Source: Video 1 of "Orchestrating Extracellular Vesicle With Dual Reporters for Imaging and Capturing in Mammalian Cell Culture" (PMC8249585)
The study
The authors fuse an EV-targeting membrane protein (viral VSVG or a truncated CD63) to GFP and a 6xHis affinity tag, express the fusions in human 293T cells, and study the extracellular vesicles (EVs) collected from the culture medium.

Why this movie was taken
It is one of three nanoparticle tracking recordings of isolated EVs in liquid. The three samples are non-transfected control, 6xHis-VSVG-GFP and 6xHis-tCD63-GFP-Puro EVs; the file has no caption or label, so which one this is remains unsure. EVs came from serum-free medium, 0.22 µm filtered and precipitated with ExoQuick-TC. No cells are in view. Single greyscale panel, NanoSight LM10, 405 nm laser: brightness is scattered laser light, not GFP fluorescence. Methods state recordings of 60 s per sample; the time span of this file, frame interval and scale are not given.

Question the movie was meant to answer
How do the isolated particles move in suspension, and does their motion differ between modified and unmodified EVs?

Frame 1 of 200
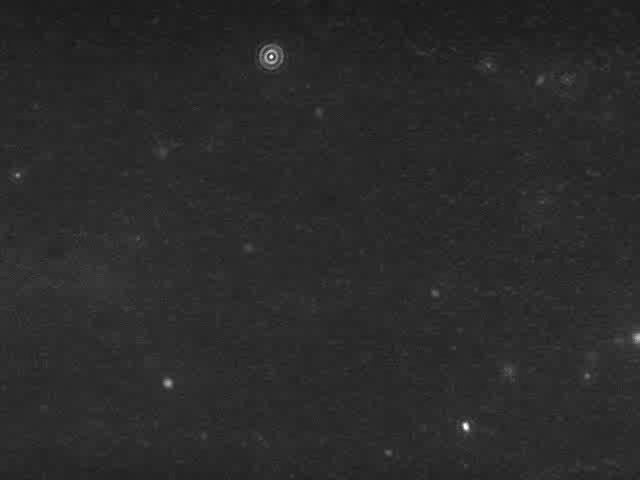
These particles are most likely extracellular vesicles that 293T cells shed into their medium: lipid-bilayer sacs enclosing a little cytosol, now cut off from the cells that made them. In other work, such vesicles arise either inside multivesicular endosomes, where CD63 is enriched, or by budding from the plasma membrane, a route VSVG can drive. If this is a modified sample, the fusion protein sits in the vesicle membrane, but scattered light cannot reveal it. The vesicles have no motor; water molecules strike them unevenly and they diffuse, smaller ones faster, so their tracks report hydrodynamic size. The experiment asks whether adding the fusion protein changes that motion, as it might if it enlarged vesicles or made them clump.

At the start the suspension is dilute, with roughly a dozen or so distinct, well-separated particles and no obvious large clumps. Their brightness varies widely. Scattering rises very steeply with size, so the few brilliant particles are probably larger vesicles or small aggregates, although depth also matters: the ringed one lies out of focus, so its rings are not its membrane. Protein or lipoprotein co-precipitated by ExoQuick would scatter too, so not every spot need be a vesicle. A single frame cannot yet show diffusion or drift.

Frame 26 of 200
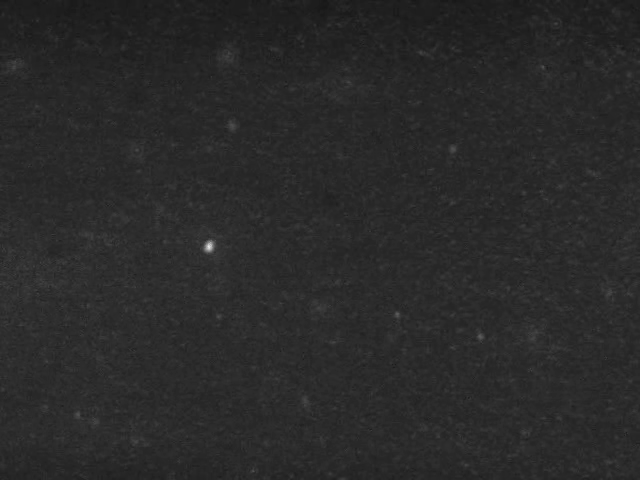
The suspending liquid is carrying the vesicles along together, while thermal collisions add a smaller random motion. At least four particles that I can follow shift in the same direction, fairly steadily, and the ringed one leaves the field that way. Their sideways steps reverse irregularly and differ between neighbours, as Brownian motion would produce. The shared drift is therefore probably bulk flow, left from loading or driven by laser warming. Only the scatter left after removing that drift reports size. Differences in drift speed could reflect depth in the flow as well as diffusion.

Scattering proves a poor guide to size here: the brightest particle is one that was only moderately bright at the start and has since dimmed and recovered more than once, while the earlier brightest has faded. This weakens my earlier reading of brilliance as large size. The particles are probably moving in depth through the beam and focus, or tumbling if they are asymmetric aggregates. I see no merging or clumping.

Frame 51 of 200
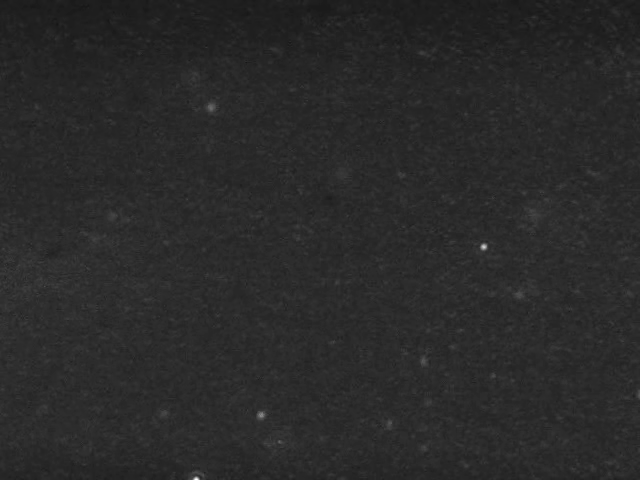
The liquid still carries the vesicles in one direction, and it now looks layered, moving faster at some depths than at others. The brilliant particle from the last note travels about one and a half times as far as the compact bright one. It leads in only about two thirds of single steps, because Brownian jitter is nearly as large as the drift per frame, but it also travelled clearly farther over the preceding interval. Chance collisions would tend to average out over that many steps, so this supports flow that varies with depth over diffusion alone. A faint ringed, out-of-focus newcomer also drifts at roughly half the speed of a sharper particle beside it, though over too few frames to exclude chance. Sedimentation or buoyancy is a less likely cause, since particles this small respond very weakly to gravity.

Brownian motion remains in the small sideways steps, which reverse and often disagree between neighbours. The faster particle fades midway and then brightens again without visibly joining or shedding anything, so depth or tumbling still explains it better than growth. Fresh particles enter from upstream as others vanish, so the sampled population turns over. I see no lasting aggregation, and nothing here identifies the sample.

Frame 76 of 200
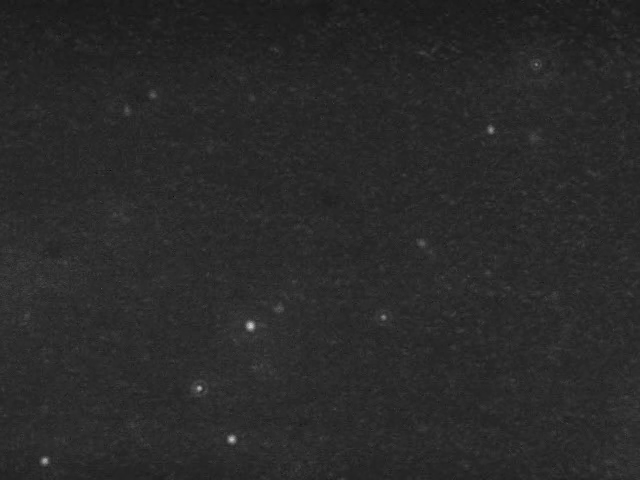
The flow still sets the pace for the vesicles, and its layering looks persistent. A brilliant ringed particle, which has just entered and is not the faint ringed one of the last note, covers only about 60% of the distance travelled by its bright neighbour once both can be followed, and the compact particle farther away moves at an intermediate rate. Their sideways steps are small and uncoordinated, as Brownian motion predicts.

The ringed particle and its neighbour travel abreast for a while, never nearer than a couple of ring widths, then separate as the faster one pulls ahead. They do not move as a linked pair, but they never come close enough for this to test whether vesicles stick.

Both flare partway through, then dim, while the compact particle does not, so a change in overall laser power is unlikely. The ringed particle's rings keep nearly the same width, suggesting little change in its depth. I would therefore shift its flicker toward tumbling of an irregular particle, perhaps an aggregate, or uneven illumination. Growth is improbable because the flare reverses.

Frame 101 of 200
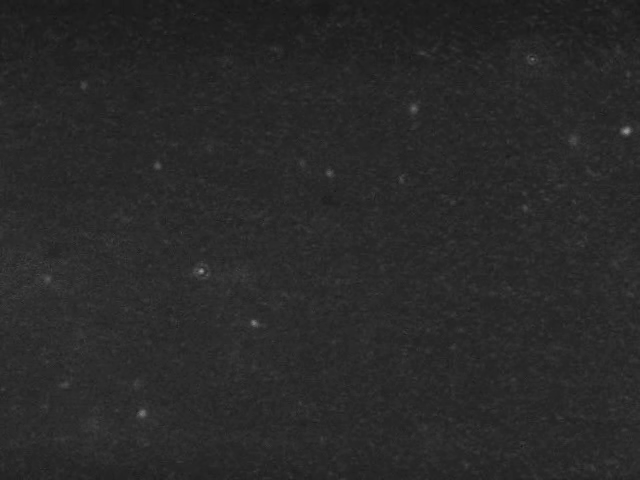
The suspension's flow still carries the vesicles, unevenly. The faint ringed particle near the downstream edge makes almost no net progress, while others travel far: the brilliant ringed particle and the compact one near it keep equal pace, and the bright particle goes roughly a third farther. The slow one still jitters as freely as its neighbours, so it is not stuck to a chamber wall; it probably floats in a slow layer, and its broad halo puts it well out of focus.

Brownian motion also separates particles. From entry to now the brilliant ringed particle takes clearly smaller random steps than most, equivalent to about a third of the typical diffusion coefficient and so probably two to three times the hydrodynamic diameter. It is a good candidate for a large vesicle or aggregate, and it is one of the most persistently bright.

The bright particle and a faint neighbour drift at similar speed, so may lie at similar depth. They nearly overlap, then two spots appear again, giving no evidence of lasting attachment, although I cannot be sure which is which afterwards.

Several widely spaced particles are bright together early on and dim by the end, but across all tracked particles brightness varies independently, so this is probably coincidence rather than changing laser power. A momentary flare therefore remains poor evidence for size or clumping.

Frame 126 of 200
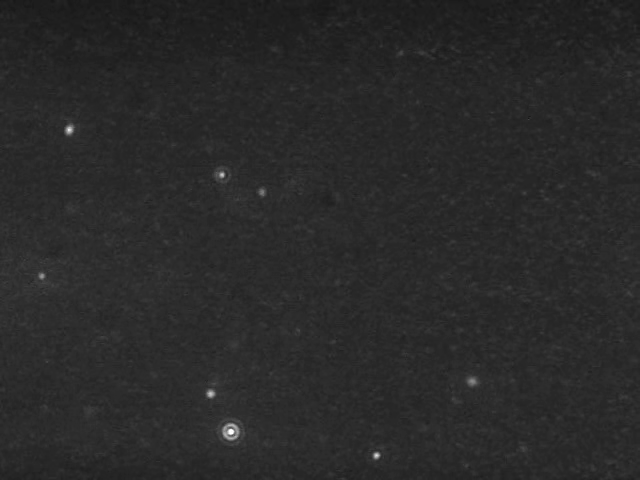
The flow still carries the vesicles downstream, but diffusion keeps altering each particle's pace. The compact particle and the brilliant ringed one beside it, which kept equal pace before, now part, with the compact one travelling about a third farther; random steps of the size seen here could produce much of that. Two upstream newcomers, one strongly ringed and one compact, advance almost equally once both are fully in view. Taken over all the tracks so far, however, ringed particles drift about a fifth slower than unringed ones. Rings probably mark one side of focus, and the liquid there appears slower, so the flow is layered in depth even though neighbouring pairs do not always show it. The newcomers' spacing and sideways steps vary independently, so I see no sign that they are joined.

The nearly stationary ringed particle creeps slightly downstream before fading from view, as expected of a freely diffusing particle in slow liquid.

One particle flares brilliantly just as several others dim, so shared laser or gain changes cannot explain the flicker; changing orientation or fine-scale unevenness of illumination remains possible. Another newcomer becomes visible well inside the field, probably arriving from depth, so fading need not mean vesicle loss.

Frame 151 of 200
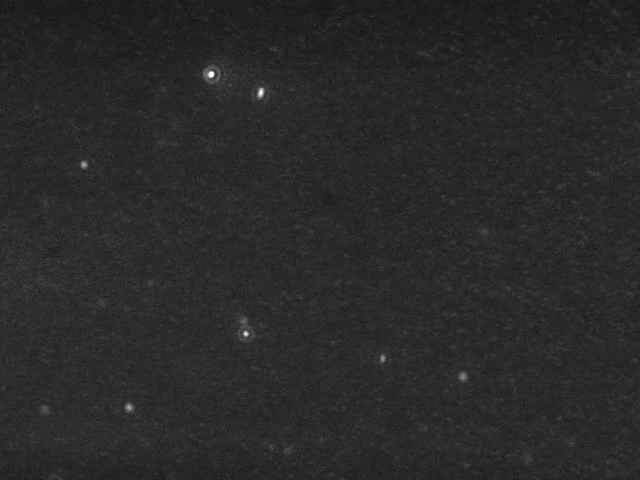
The liquid keeps carrying the vesicles downstream, and random motion within the drift now brings two of them nearly into line. A strongly ringed particle travels about a third farther than the compact one ahead and all but catches it. Because it had no such lead in the preceding interval, chance steps explain this better than a faster layer. They overlap partly at the end but stay two distinct spots, so this is probably a close pass at different depths rather than sticking. Farther downstream, a ringed and a compact particle advance equally.

One particle near the side of the field wanders well off the flow direction, having strayed the opposite way in the preceding interval. Its frame-to-frame jitter is no larger than that of most particles, so nothing marks it as a smaller, faster-diffusing vesicle; it is probably an unusually long run of chance steps, perhaps with some local sideways current.

Several particles nearly vanish midway while others flare, out of step, and most reappear on their own paths, so fading again need not mean loss. A bright core briefly stretches in two particles, which could be motion blur or tumbling irregular aggregates.

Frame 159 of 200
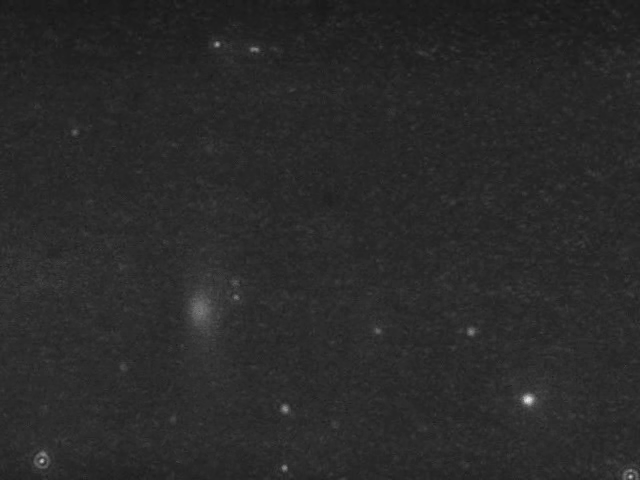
The flow still carries the suspension and now brings in a broad, diffuse scatterer close to the overlapping pair. It drifts downstream faster than either member of the pair, so it is suspended material rather than a mark on the chamber. It is probably far out of focus yet scatters strongly, as a large aggregate or contaminant might. Filtration came before ExoQuick, so clumps of vesicles or protein could have formed during precipitation. Its haze cannot give a size, and it fades once before returning much stronger.

The close pair now advances equally instead of one overtaking the other. Their gap narrows to overlap, then reopens, which argues against firm attachment; similar flow plus independent jitter explains their pace.

Upstream, a faint smudge sharpens into a brilliant spot, probably moving into focus, and covers about twice the slowest particle's distance. Far downstream, the two that kept pace before now part, the compact one travelling about 40% farther, a difference that diffusion alone can produce over eight frames.

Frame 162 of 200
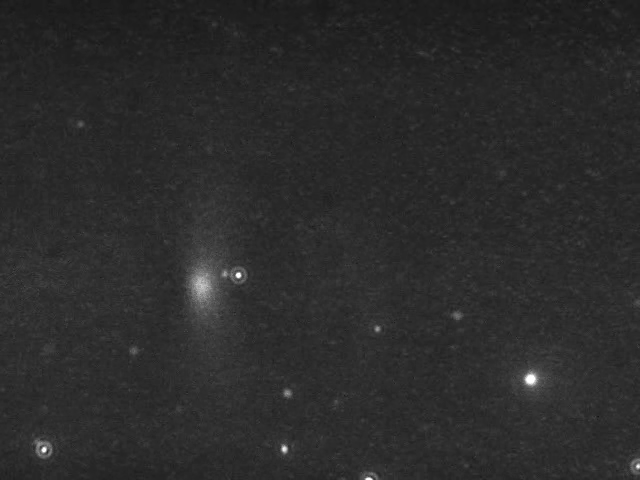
Random steps within the flow separate particles that looked matched in the last note. The rear member of the close pair covers more than twice the downstream distance of the front one and draws level beside it, but three steps of ordinary Brownian jitter make such differences common, so this says little about layering. The line between their centres swings about a quarter turn while the gap changes modestly, then widens again. A loosely linked, tumbling doublet could do this, but so could vesicles passing at different depths, which I favour because their gap has varied before. The rear one flares abruptly as its partner stays faint, so growth or fusion is unlikely.

The diffuse scatterer goes slightly farther than even that overtaking particle, in almost uniform steps and with hardly any sideways straying. Vesicles elsewhere in the field jitter several times more, so it probably diffuses much less, as a large aggregate would, and rides in fast liquid. It dims and recovers again.

One small particle near mid-field makes almost no net progress, stepping forward and then back, and another moves sideways almost as far as downstream. Both fit ordinary diffusion, and three steps cannot size either.

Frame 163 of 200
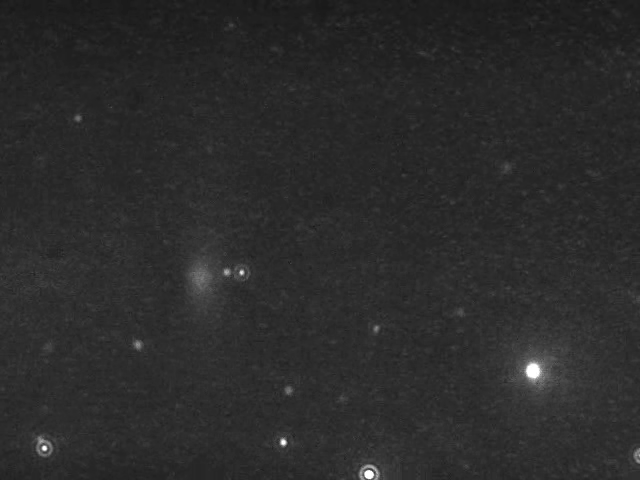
The flow carries the vesicles one small step on, by unequal amounts. The diffuse scatterer and the brilliant upstream particle advance several times as far as the pair's front member and at least twice as far as its rear one. The scatterer's lead fits its steady earlier pace, but for the vesicles one step is dominated by Brownian jitter and cannot show which layer they ride in. The small mid-field particle again hardly progresses.

The pair's members both shift a little downstream and to the same side, with only a slight change in gap. One shared step could be chance or local flow, so it does not revive the linked-doublet idea. The flared member dims while its partner brightens slightly, confirming that the flare was not growth.

The brilliant particle's core and halo expand, most likely because stronger scattering saturates the camera, not because the particle swells or fuses; nothing is seen joining it. The diffuse scatterer dims at the same moment, so a shared laser or gain change cannot explain both; depth, orientation or uneven illumination remain likelier.

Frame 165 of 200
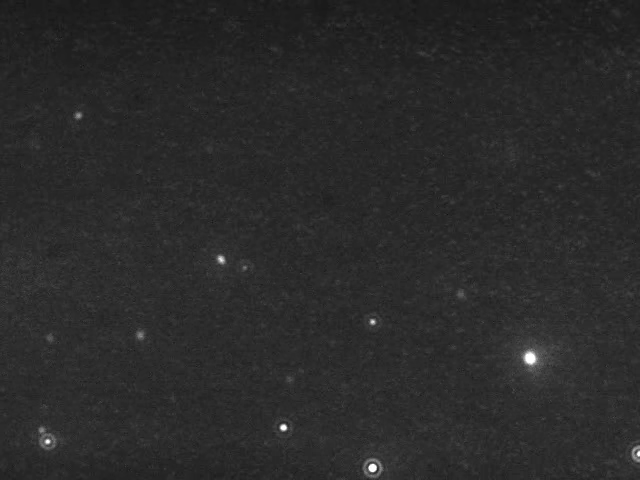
The close pair now comes apart, which weakens the linked-doublet idea further. One member travels roughly two and a half times as far downstream as the other while they step apart sideways, so their gap widens by more than half over two successive steps. Two unattached particles, each with its own Brownian motion, would do this without needing different layers; a tightly bound dimer would not. A ringed particle and its faint companion near the upstream edge also separate, more modestly.

The diffuse scatterer disappears abruptly. It has faded and returned before, so lost illumination or an unfavourable orientation is likelier than an aggregate breaking up. A fainter particle likewise drops out and reappears farther downstream.

The brilliant particle keeps drifting as its core and halo shrink, supporting changing scatter rather than swelling. The small mid-field particle stays almost still, then steps clearly downstream, consistent with diffusion superimposed on flow.

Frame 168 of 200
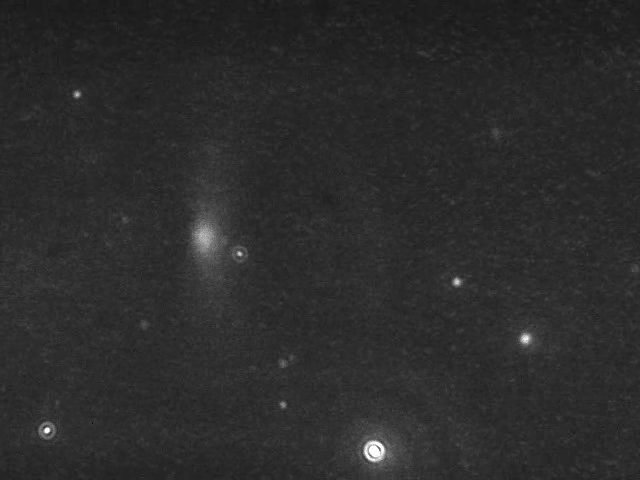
The diffuse scatterer returns, still riding the flow, which supports a brief loss of scattering rather than an aggregate breaking up. It reappears faintly beside the close pair, strengthens, and in one step travels about twice as far downstream as the pair's visible member. The other member is distinct at the haze's edge, then lost in its glare, so its disappearance is no evidence of capture.

The pair's gap stops widening first, and both advance similarly, so its earlier separation was not steady; layered flow plus Brownian jitter still fits. Near the upstream edge, the faint companion travels about twice as far as its ringed neighbour while both can be followed, so those two continue to part.

One upstream particle brightens into a broad saturated core as the halo-bearing particle and a compact one dim, again ruling out a purely shared laser change. The compact particle and the small mid-field one each look elongated for a moment; tumbling of irregular aggregates or motion blur could explain this. The mid-field particle then fades out.

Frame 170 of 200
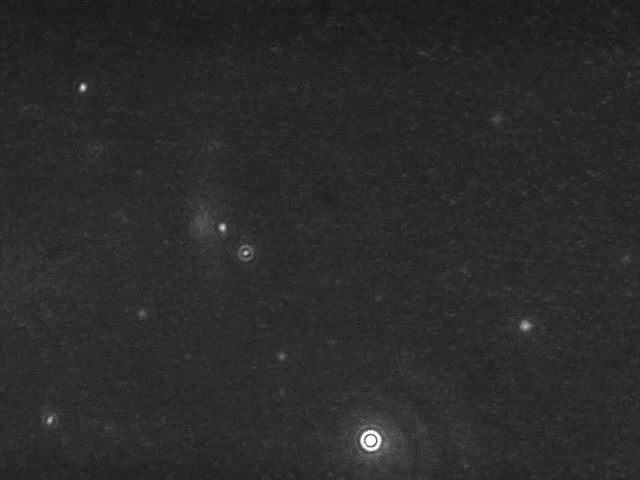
As the diffuse scatterer fades, the close pair's hidden member shows again as a compact bright spot beside it. That supports masking by glare rather than capture, although the gap in its track leaves its identity probable, not certain. The haze keeps moving quickly and evenly downstream, while the pair's ringed member makes almost no net progress, stepping forward, then back, and wandering sideways. Ordinary Brownian steps over two frames explain this, and the two are clearly not coupled.

The ringed particle at the side of the field shows an elongated core whose long axis tilts one way, then the other, while its downstream drift continues; its ring is slightly stretched at first too. Thermal motion during the exposure would smear core and ring together, so blur is at least as likely as a tumbling aggregate.

The halo-bearing particle dims and partly recovers, but its compact neighbour fades from view as the brilliant upstream particle stays saturated. Local illumination, depth or orientation therefore still shapes brightness, and the fading is no evidence of vesicle loss.

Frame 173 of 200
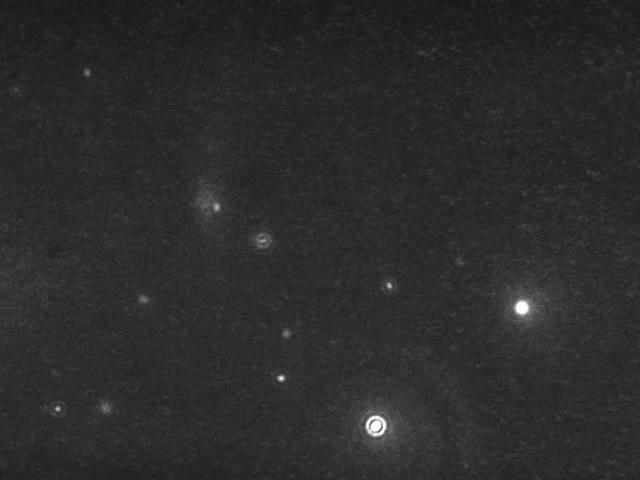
The flow carries the diffuse scatterer and the pair's compact member downstream at nearly equal pace. The ringed member covers only about two thirds as far and is jostled sideways, away from them, so the pair keeps parting. The compact spot edges onto the haze's flank. Three shared downstream steps could reflect capture, but their sideways gap still changes, so chance similarity of pace and projection explain it as well.

The ringed member's core is now elongated and swings from steeply tilted to almost crosswise as the particle drifts, and the brilliant upstream particle's core becomes oval. Tumbling aggregates could do this, but the ringed member's random steps since it entered are at least as large as those of most particles, so it is unlikely to be a large aggregate; motion blur or an optical effect of overlapping core and ring fits it better.

The halo-bearing particle flares to saturation with nothing seen joining it, while the particle farthest downstream dims, so neither vesicle growth nor a shared laser change explains it. Others brighten into view inside the field, probably from depth or better illumination.

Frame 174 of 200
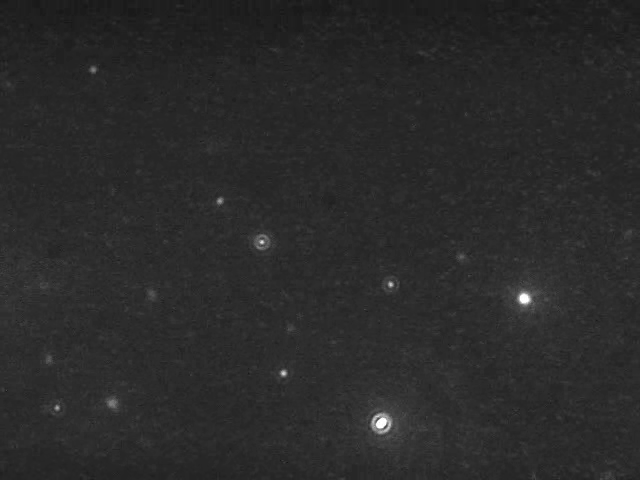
The flow's layering shows best when tracks are pooled, and the vesicles' optical signature goes with it. In this single step the four ringed particles I can follow advance least or, like the pair's ringed member, slip slightly back, while compact and blurred unringed ones mostly go farther. One step is mostly Brownian jitter and proves nothing alone. Over all the tracks up to now, though, ringed particles drift about a fifth slower than unringed ones. Rings therefore probably mark one side of focus, where the liquid is slower; individual particles still overlap widely in speed.

Most particles also step sideways in the same direction, by unequal amounts. Sideways steps have otherwise been uncoordinated between particles, so this is probably coincidence; a whole-camera shift would move all equally.

The diffuse scatterer fades away again, leaving the compact member intact and clearly separate from the ringed one. That gives no evidence of capture. The ringed member's core is round again, while the brilliant upstream particle's core becomes more elongated; motion blur or tumbling could explain the latter. The halo-bearing particle's glare shrinks, so its flare reflected scattering rather than growth.

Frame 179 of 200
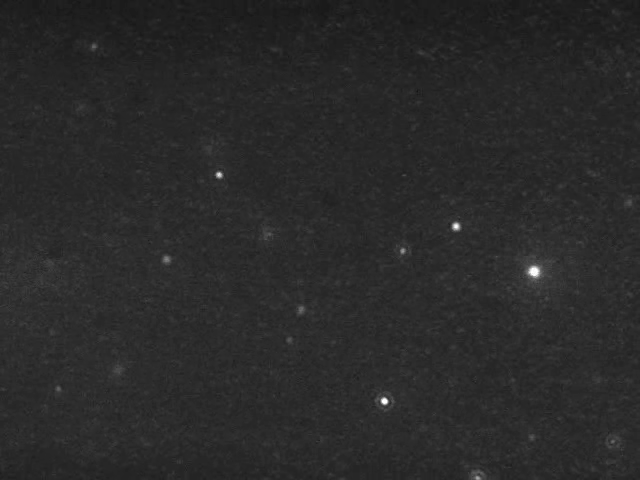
The flow carries the vesicles on, and five steps again mix particles of every appearance. Ringed particles still average less progress than unringed ones, but one small ringed particle travels nearly four times as far as the pair's ringed member, matching the fastest unringed ones. It almost vanishes partway, so its identity is probable rather than certain. Brownian steps over so short a time can produce such a contrast, so it does not overturn the slower average of ringed particles; it shows that rings are a tendency, not a reliable label for slow liquid.

The diffuse scatterer returns only as faint haze just downstream of the pair's compact member. The two move at similar pace yet stay separate, again favouring coincidence of speed over capture.

The halo-bearing particle nearly disappears, then flares while the brilliant upstream one loses its saturated core. This opposite timing fits changing orientation, depth or local illumination better than growth or rupture. The pair's ringed member shows a reorienting core before fading; since it jitters as freely as a typical vesicle, motion blur is likelier than a large tumbling aggregate.

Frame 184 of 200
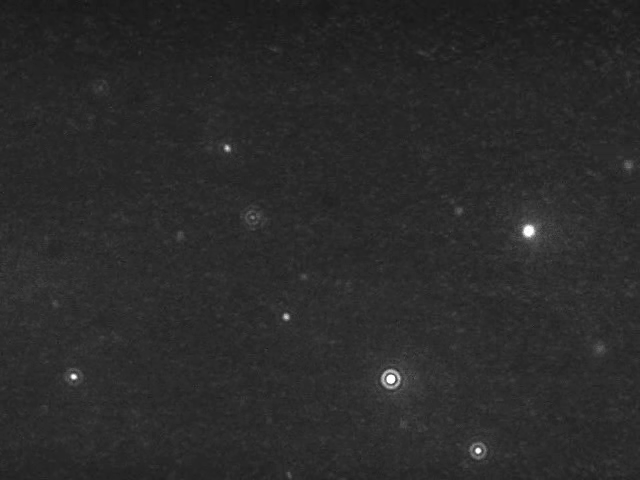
The flow carries the vesicles on, with sideways steps that differ between neighbours. Four particles along one side of the field move toward its middle, some nearly as far as they go downstream, while a ringed particle nearby moves a similar distance the opposite way. Diffusion over five frames can do most of this; a weak local sideways current may add to it. The halo-bearing particle outruns its fading compact neighbour about two and a half times, also a contrast that so few steps can produce by chance.

The brilliant upstream particle dims and its rings nearly vanish, then it flares to saturation with rings at their strongest. A faint spot likewise brightens and gains rings. Ring visibility therefore depends partly on scattering strength as well as on depth.

This brilliant particle also takes somewhat smaller random steps than most since it entered, so it may be a larger vesicle or an aggregate.

The halo-bearing particle peaks with an elongated core, fades, then flares again while the upstream one is still saturated, so their opposite timing was not lasting. Cores elongate at different moments, which independent Brownian blur or tumbling would both produce. I see no joining, so growth remains unlikely.

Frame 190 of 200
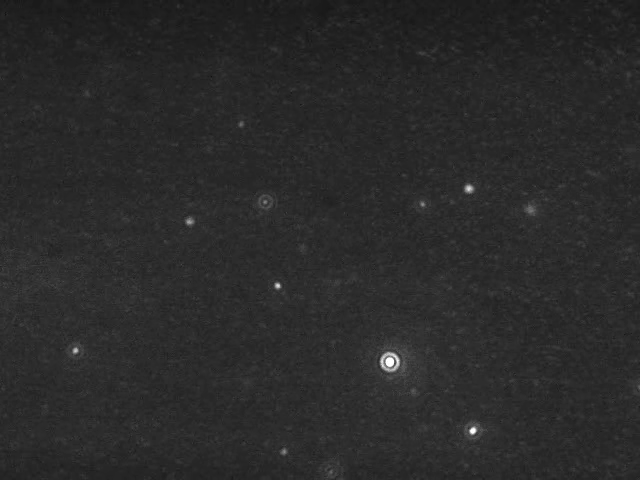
The flow carries the vesicles downstream, and the halo-bearing particle loses its lead. It and its compact neighbour now cover almost the same distance, so the 2.5-fold difference in my last note was temporary, as diffusion would make it. The halo-bearing particle advances early, then slows and briefly slips back, a Brownian step against the drift. Its saturated core collapses abruptly while the neighbour brightens and the brilliant upstream particle stays saturated. With nothing seen leaving it, changing illumination, depth or orientation is likelier than rupture.

Several particles still elongate briefly along different axes and round up again, but in one mid-field particle the rings stretch along with the core. Thermal motion during the exposure could smear both. Vesicles that passed a 0.22 µm filter should be too small for their shape to be resolved, and blur from each particle's own motion need not be shared. Larger aggregates formed during precipitation remain possible.

